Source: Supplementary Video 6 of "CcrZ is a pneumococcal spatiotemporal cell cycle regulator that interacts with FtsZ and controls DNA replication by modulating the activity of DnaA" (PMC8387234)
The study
The authors take a pneumococcal gene of previously unknown function, ccrZ, which is conserved in most Firmicutes, remove or deplete its product, and use live microscopy, genetics and biochemistry to find out what the protein does in the cell.

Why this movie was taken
It follows the chromosome in live cells that lack CcrZ. The strain is S. pneumoniae with ccrZ deleted (label in the frame: ccrZ::ery). All cells carry HlpA-mKate2, a red fluorescent fusion of the nucleoid-associated protein HlpA, used as a chromosomal marker; it is shown in red, with the brightest spots appearing orange to yellow. Cells are seen in phase contrast (grey), where cell bodies look dark. Single panel, one group of cells growing at 30 °C; there is no wild-type panel for comparison. One image every 5 min; the printed clock runs from 00:00 to 02:40 (read as h:min). Scale bar 3 µm.

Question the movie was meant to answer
How is the chromosome marker distributed within and between cells as they grow and divide without CcrZ?

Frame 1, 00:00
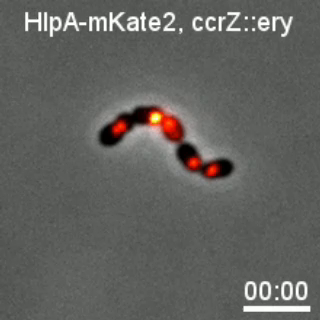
*Streptococcus pneumoniae* is an ovoid bacterium that builds wall and divides at midcell, and its daughters often stay attached as a short chain. Each daughter must inherit a copy of one circular chromosome. Normally DnaA starts replication at the origin, the sister copies move apart as the cell elongates, driven mainly by the membrane-bound protein RocS with smaller contributions from ParB and SMC (PMC11500499), and the septum closes between them. The pneumococcus lacks the classical Min and nucleoid-occlusion systems, so division and replication have to be matched in other ways. HlpA, the HU protein, binds transiently across the whole nucleoid (PMC12014288) and so reports where it lies. The movie asks whether this matching holds without CcrZ.

The chain of about five cells already carries its DNA unevenly. Most cells have one compact HlpA focus and long stretches of cytoplasm without signal. In the two cells at one end of the chain, the nucleoids sit off-centre, toward the shared junction. Near the middle, one cell holds a very bright focus against its neighbour, while that neighbour is filled with diffuse signal. The neighbour may have lost or decondensed its DNA, leaving HlpA unbound, but a single frame cannot show this. With this reporter, only about 1% of otherwise wild-type cells show segregation defects (PMC11500499), but without a wild-type panel here I can't yet attribute the pattern to the missing CcrZ.

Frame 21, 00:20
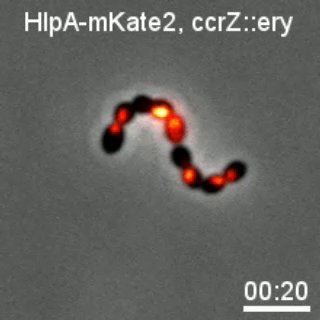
Division goes ahead in four of the five cells whether or not the DNA is ready to be shared, and the outcomes differ. The two cells at the ends of the chain constrict across their nucleoid, and its single HlpA mass becomes two foci flanking the new septum. In the end cell farther from the diffusely labelled one, HlpA still runs through the narrow neck and most of the larger daughter is empty, so whether both daughters will keep DNA is open. In the other two, constriction separates one half holding the whole HlpA focus from a half with little or no signal, probably an anucleate daughter. Those cells may have started dividing with a single unreplicated chromosome, or with sister copies that never separated. HlpA shows where DNA lies but not copy number, and phase contrast can't confirm that septa have closed.

The off-centre nucleoids of the end pair turn out to lie beside new division sites: one splits at its own midcell, and the other sits next to a fresh constriction.

The diffusely labelled cell neither constricts nor clearly enlarges, so it is possibly damaged or arrested.

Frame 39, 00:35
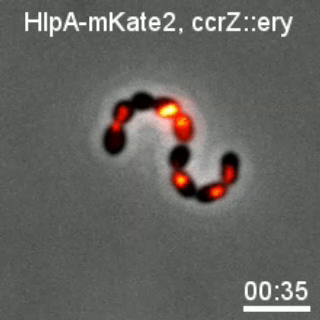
The same division step is now ending differently at the two ends of the chain. In the end pair beyond the two central halves, the daughters' HlpA foci move off the septum and into each cell body as the cells pivot apart, so this chromosome has probably been partitioned. At the opposite end, HlpA still runs through the narrow neck, and most of the large end daughter lacks a nucleoid: the septum may be closing on a trapped chromosome. That daughter gains a faint diffuse haze from about 00:30, perhaps HlpA released from broken DNA, though cutting isn't visible here.

The two signal-poor halves round up as their constrictions deepen, and neither gains a nucleoid. This strengthens the anucleate reading, although one keeps a trace of HlpA near its sister. The diffusely labelled cell still shows no division.

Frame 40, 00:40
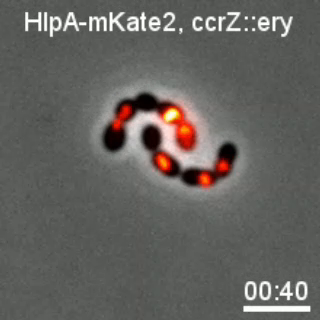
The chain breaks at an old junction, between the diffusely labelled cell and the signal-poor daughter next to it. The freed segment swings inward, probably because growth had put strain on the bent chain. In pneumococcus, the wall hydrolase LytB separates daughter cells (PMC4633669), and here that late step of daughter separation still works without CcrZ.

The freed signal-poor daughter loses its trace of HlpA beside its sister and shows a faint, even haze with no focus. The trace may have been DNA drawn back into the sister or degraded, leaving unbound HlpA. Either way, this cell is now very probably anucleate. Its sister's nucleoid lengthens and lies nearer mid-cell.

At the opposite end, HlpA still spans the neck, so that chromosome remains trapped. The haze in the large daughter there is barely above the dark level, so its small change in this frame says nothing about DNA breakage.

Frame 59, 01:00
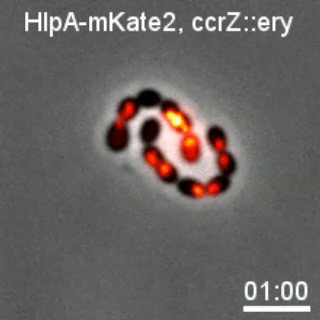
Cells that kept a nucleoid are going through another division cycle, while those that lost it are not. In the freed segment, all three nucleoid-bearing cells lengthen and their HlpA masses resolve into two, first in the inner end-pair cell and the anucleate cell's sister (by 00:50), then in the outermost cell. Both end-pair cells constrict between their foci, so all four daughters appear to carry DNA. Segregation can therefore still work here, and these chromosomes have probably replicated, although HlpA doesn't count copies. The foci still sit close to the new septa, probably because sister DNA has only just separated.

The two signal-poor cells neither divide nor visibly enlarge, as expected without a chromosome to supply new transcripts. The sister that kept all the HlpA in the freed segment now has two masses, so it may have held replicated copies or replicated since.

The brightest nucleoid stretches toward the diffusely labelled neighbour, which remains undivided. At the opposite end, HlpA still spans the neck while the haze in the large daughter more than doubles between 00:45 and 01:00, and that daughter has stopped enlarging. Both fit trapped DNA being broken, with HlpA coming off it, but neither shows the break.

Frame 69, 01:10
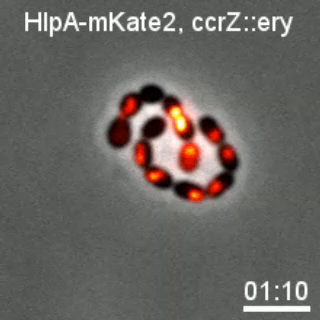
The anucleate cell's sister completes its visible division, and its two HlpA masses go one to each daughter, which pivot apart by 01:10. One unequal division therefore left a cell whose nucleoid could still be partitioned. All six nucleoid-bearing cells in the freed segment now have their own HlpA mass. In the outermost pair the masses move off the new septum, while in the inner pair one stays close to it, so DNA repositioning after division is uneven.

The brightest nucleoid withdraws its extension toward the diffusely labelled neighbour by 01:05 and sharpens into two lobes as its cell elongates. The lobes are probably sister chromosomes starting to separate. The extension may have been DNA held near the old junction, but its retraction doesn't reveal a connection across it.

At the opposite end, the HlpA bridge fades to a faint trace while the large daughter's haze rises. Trapped DNA may be withdrawing or breaking, but neither is resolved. The diffusely labelled cell and the signal-poor cells still do not divide.

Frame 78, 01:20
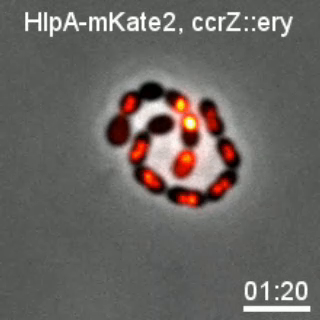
The brightest nucleoid now goes to both daughters. Its two lobes draw apart by 01:15 as the cell constricts between them, and the halves bend at the new septum, each with a compact HlpA focus beside it. This cell had kept all the visible HlpA when its sister became signal-poor, so it probably held replicated or unseparated chromosomes. It is the second lineage here to partition DNA after an unequal division. The daughter next to the diffusely labelled cell has the brighter focus, which could mean more DNA or only more HlpA or tighter packing.

In the freed segment, nucleoids that lay near new septa lengthen and shift toward mid-cell, and several look two-lobed by 01:20. The uneven repositioning I noted is therefore at least partly a delay. The lobes may be sister chromosomes starting to separate ahead of the next division.

The end daughter keeps its haze and a faint HlpA trace at the neck, so its trapped DNA is unresolved. Neither signal-poor cell divides, nor does the diffusely labelled one.

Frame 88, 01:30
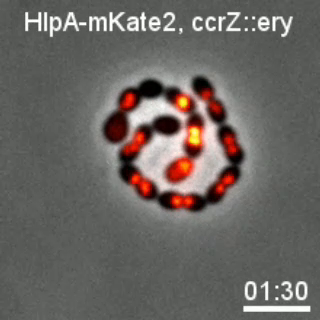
Chromosome partitioning and division are now broadly in step in the freed segment. All six nucleoid-bearing cells have lengthened, and by 01:30 their HlpA masses are two-lobed or split, which supports my reading of the lobes as separating sister chromosomes. The outermost cell is furthest along: it pinches between its masses, leaving one beside each face of the new constriction, about 30 minutes after its last division. These lineages therefore cycle without CcrZ, with no new signal-poor half in this interval.

The brightest nucleoid leaves the septum, and by 01:30 sits as two lobes at mid-cell. Such rapid splitting suggests it already held replicated DNA. Its sister's focus also moves inward but stays single.

At the opposite end, the cell tethered to the hazy daughter still has one HlpA mass and has not divided since the early cut, so trapped DNA may be holding it back. The signal-poor cells remain undivided, as does the diffusely labelled one, though its persistent brighter patch suggests it may retain some DNA.

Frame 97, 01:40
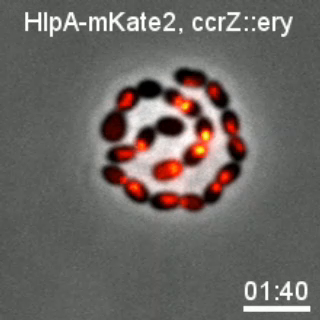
All six nucleoid-bearing cells in the freed segment have now gone through this round of division, but in two of them the chromosome looks unequally shared. In four pairs each daughter carries a distinct HlpA mass. In the other two, neighbours along the chain, one daughter keeps a large nucleoid, while by 01:40 its sister shows an even haze with only a small or weak focus at the shared neck. This resembles the hazy end daughter, so these septa may have closed on DNA that was still separating, with broken DNA releasing HlpA. Neither breakage nor copy number is resolved. My 01:30 statement that partitioning and division were broadly in step was too generous.

The brightest nucleoid splits between two daughters, about 20–25 minutes after its last partition, supporting the idea that it held extra replicated DNA. Its sister's nucleoid becomes two unequal lobes.

The signal-poor, diffusely labelled and hazy end cells still do not divide, nor does the cell tethered to the hazy one.

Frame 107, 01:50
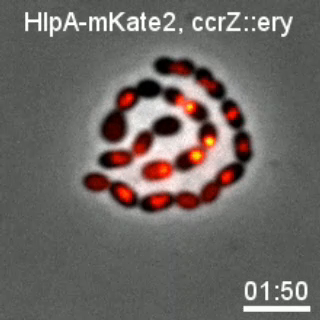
Division is now probably destroying chromosomes as well as missharing them. In two more pairs of the freed segment, one daughter loses the compact HlpA focus held against its new septum and fills with haze. One changes within a single frame, by 01:45. The other, next to the signal-poor cell, goes in two steps: its cytoplasm brightens at 01:45 while the focus is still at the neck, and by 01:50 the focus has spread into haze that stays stronger toward the sister. HlpA has therefore probably come off DNA cut by the closing septum and then degraded, in the second cell perhaps incompletely. Simple withdrawal of DNA into the sister would not readily explain the brighter cytoplasm. The sisters keep single masses nearer mid-cell, and four of six pairs now contain a hazy daughter.

Wall splitting continues: by 01:45 the freed segment breaks beside a hazy daughter, which becomes the new end of the longer piece.

The two outermost cells already constrict again, within about 20–25 minutes. The end cell's outer half is nearly without HlpA, but its nucleoid reaches the constriction, so its share isn't settled. Its neighbour's nucleoid also spans the constriction.

The bright sister foci move apart, and the neighbouring cell narrows between its unequal lobes. The older abnormal cells and the tethered cell remain undivided.

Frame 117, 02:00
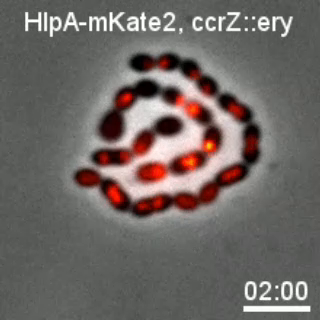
Even where division comes early, the DNA can still reach both sides. By 01:55 the outermost cell's HlpA forms a mass on each side of the constriction, and by 02:00 both halves carry signal as they separate, though the outer half's is weak. Its neighbour also divides with HlpA in both halves, but one holds only a small focus by the neck, so its share may be smaller or still trapped.

The sisters of hazy daughters lengthen and continue their cycle. The one two cells from the inner signal-poor cell now has two well-separated masses, and another constricts between two lobes. Losing one sister's DNA therefore does not arrest the survivor, whose chromosome has probably replicated again. All the hazy daughters stay undivided, consistent with lost or broken chromosomes.

Among the brightest nucleoids, one moves to mid-cell and broadens, while its sister's stays at the shared junction. In the neighbouring unequal pair, the smaller lobe remains in the neck, at risk from the closing septum.

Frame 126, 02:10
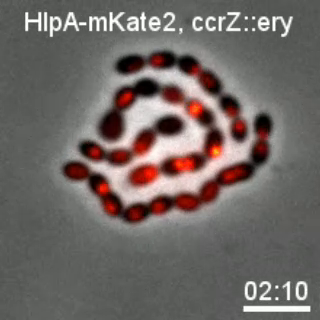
The septum has probably cut another chromosome, and this time the setting was visible beforehand: the small HlpA lobe held in the neck beside the outer signal-poor cell disappears by 02:05, while that daughter fills with even haze. Its sister keeps a compact nucleoid. Loss of the focus together with brighter cytoplasm fits HlpA released from broken DNA better than withdrawal of DNA into the sister, though the cut itself isn't resolved.

Three survivors with hazy sisters complete division by 02:10, with HlpA in both daughters each time, so losing a sister's chromosome needn't stop the next cycle. A fourth lengthens without dividing.

Nearer the free end, two more cells divide with HlpA in both halves. One pair still has signal across its neck, so its partition is unfinished. The chain then breaks at the older junction between these pairs, another sign that wall splitting still works.

The bright mid-cell nucleoid becomes two-lobed as its cell elongates; its sister's stays at their junction. The older abnormal cells remain undivided.

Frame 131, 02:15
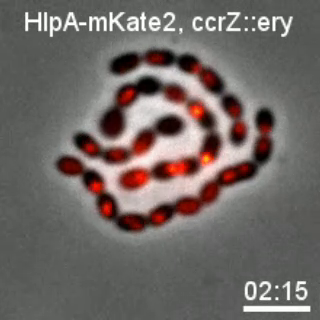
The last survivor with a hazy sister now enters division too, with DNA on both sides. The cell I saw lengthen without dividing pinches at mid-cell by 02:15, and its single long nucleoid becomes two HlpA masses flanking the constriction, the inner one brighter. All four such survivors have therefore started or completed another cycle, so a lost or damaged sister chromosome doesn't block the lineage's next division. Both masses still lie close to the new division site, so this septum could yet trap DNA.

In the recently divided pair next to the longer chain's hazy end daughter, one nucleoid moves to mid-cell as the cells pivot apart, while its sister's stays near the septum, the same uneven repositioning as before. HlpA persists at necks nearer the free ends, leaving those partitions unresolved.

The bright two-lobed cell has not constricted, and its sister's intense focus remains at their junction. The hazy, signal-poor and original diffusely labelled cells still do not divide, and no new haze appears.

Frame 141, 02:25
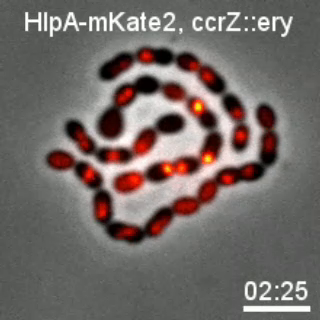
The septum has probably cut another chromosome. At the broken end of the longer chain, the HlpA I left unresolved at the neck is still there at 02:20. By 02:25 that daughter has lost its focus and filled with even haze, while its sister keeps a mass. This again fits DNA cut by the septum and then degraded. In the detached short chain, the cell next to its dim end cell pinches while its HlpA stays in one half. The other half is dark at 02:25, without haze, so it has no visible DNA yet, but a late share remains possible.

Elsewhere partitioning succeeds: the last survivor's two halves each keep HlpA, and the bright two-lobed cell constricts between separating foci. Next to the hazy neighbour of the outer signal-poor cell, the intense nucleoid lies on one side of a constriction, perhaps another unequal division. Several other nucleoids lengthen or move to mid-cell.

The tethered cell's nucleoid becomes two-lobed by 02:20, although the cell has neither constricted nor enlarged, so its DNA may be starting to separate rather than lying inert. The other older abnormal cells remain undivided.

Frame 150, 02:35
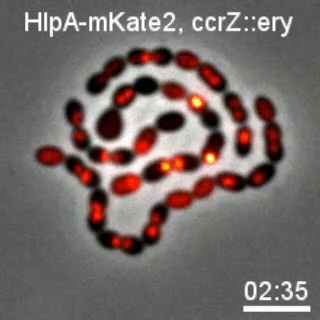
The septum and chromosome are still out of step, and DNA can cross late. In the detached short chain, HlpA reaches by 02:30 into the half that had none and spans the neck at 02:35, so the DNA is being shared after constriction began and could still be trapped. In the next pair along, one daughter's cytoplasm brightens at 02:30 while its focus still sits at the shared neck. By 02:35 the focus is gone and the haze is even, while its sister keeps an elongated nucleoid. This again probably reflects cutting and degradation, here spread over more than one frame. Beside the hazy neighbour of the outer signal-poor cell, the unequal division now looks real: the intense nucleoid stays on one side of a deeper cleft and the other half remains dim, probably anucleate.

Along the longer chain, several single nucleoids become two lobes as their cells lengthen, and two of these cells narrow between the masses. In the innermost survivor pair, HlpA lies on both sides of the constriction. The bright pair still holds both foci against its septum. The older abnormal cells do not divide.

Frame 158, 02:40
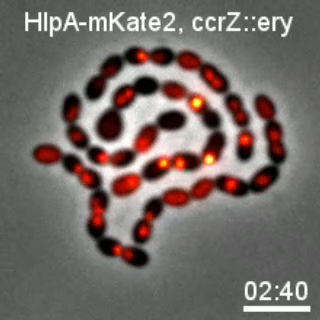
Septa are probably still closing before sister chromosomes clear them, right to the end of the movie. In the innermost survivor pair, one daughter's mass leaves the septum and thins to weak, spread signal with the far end still dark, while its sister keeps a compact focus there. This may be another cut chromosome, but DNA moving inward could look the same in one frame. In the late-sharing pair, the HlpA bridge resolves into a focus in one half and weak, spread signal in the other, so that half's inheritance is unclear. The dim end cell of the detached chain divides with only weak HlpA in both halves, so little signal doesn't by itself prevent division. The longer chain breaks at an old junction; beside the break, one pair is left with a small HlpA focus in its neck, still at risk.

Elsewhere, paired masses flank constrictions, and the bright foci edge apart. The hazy and signal-poor daughters remain undivided.

Without CcrZ, growth, division and wall splitting continue, but DNA inheritance is unreliable. Late replication initiation could explain this, but HlpA cannot test it, and wild type is absent.

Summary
*S. pneumoniae* must copy and separate its chromosome before the midcell septum closes. Without CcrZ, growth, division and wall splitting continue, but these events often fall out of step. The colony's area doubles about every 65 min, between two CcrZ-carrying colonies filmed at 30 °C (about 48 and 77 min). By 00:20, two cells in a chain of about five had divided with HlpA in only one half. At one end of the chain, HlpA bridged the neck until about 01:00 and faded by 01:10 as the large end daughter turned hazy and stopped enlarging. Nucleoid-bearing cells kept cycling: several lineages partitioned HlpA into both daughters between 00:50 and 01:20. At 01:40, 01:45, 01:50, 02:05, 02:25 and 02:35, daughters lost or were losing a septum-side focus as their cytoplasm filled with haze, probably because the septum cut DNA that was then degraded. A case at 02:40 is uncertain. Sisters of the earlier hazy daughters divided or entered division again by 02:15. Hazy and signal-poor daughters did not divide, though one dim end cell did. By 02:40 about 12 of just over 40 cells were dark, hazy or diffusely labelled. A shortage of replicated chromosomes is a likely cause, since under-replication is reported for pneumococci without CcrZ (PMC9135335), but it was not measured here.

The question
The movie answers partly. It shows clearly that HlpA is unevenly distributed: many cells keep one or two compact masses, some look nearly empty, others are hazy, and nucleoids often sit against or across a septum (01:00, 01:40, 02:10, 02:40). Inheritance is unequal but not always faulty, since many divisions give HlpA to both daughters. Some apparent losses proved to be late sharing (02:00, 02:30), so single frames mislead. HlpA does not report origin number, replication or DNA cutting. In another study, the same reporter showed segregation defects in about 1% of otherwise wild-type cells (PMC11500499), far fewer than here. Still, one colony of related cells with no wild type filmed alongside can't give a defect rate or, alone, tie the pattern to CcrZ loss.

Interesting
1. A septum-side focus becomes haze in one daughter within one or two frames, while the sister keeps compact DNA. In some cells the cytoplasm brightens before the focus goes. This suggests septal cutting followed by nuclease digestion in the cut daughter. Confidence is moderate; HlpA unbinding is an alternative. Test with a DNA dye, origin and terminus tags and a septal marker, with and without RexAB, a helicase–nuclease that begins break repair in *S. aureus* (PMC7683395).

2. The later hazy daughters do not divide, yet five followed for 35 to 60 minutes enlarged by roughly 10–30% and their haze kept brightening. They may still make protein from remaining DNA or transcripts, or mKate2 may still be maturing. The first signal-poor cells barely grew. Confidence is low to moderate, because the display scale is not linear. Test by following hazy cells with a DNA dye and an inducible reporter.

3. The cell tethered to the hazy end daughter keeps its nucleoid yet neither enlarges nor divides for about two hours, unlike the later survivors. Its nucleoid turns two-lobed only by 02:20. Trapped or damaged DNA may hold it back. Confidence is low, from one cell. Follow many such cells with a DNA-damage reporter such as tagged RecA, plus FtsZ.

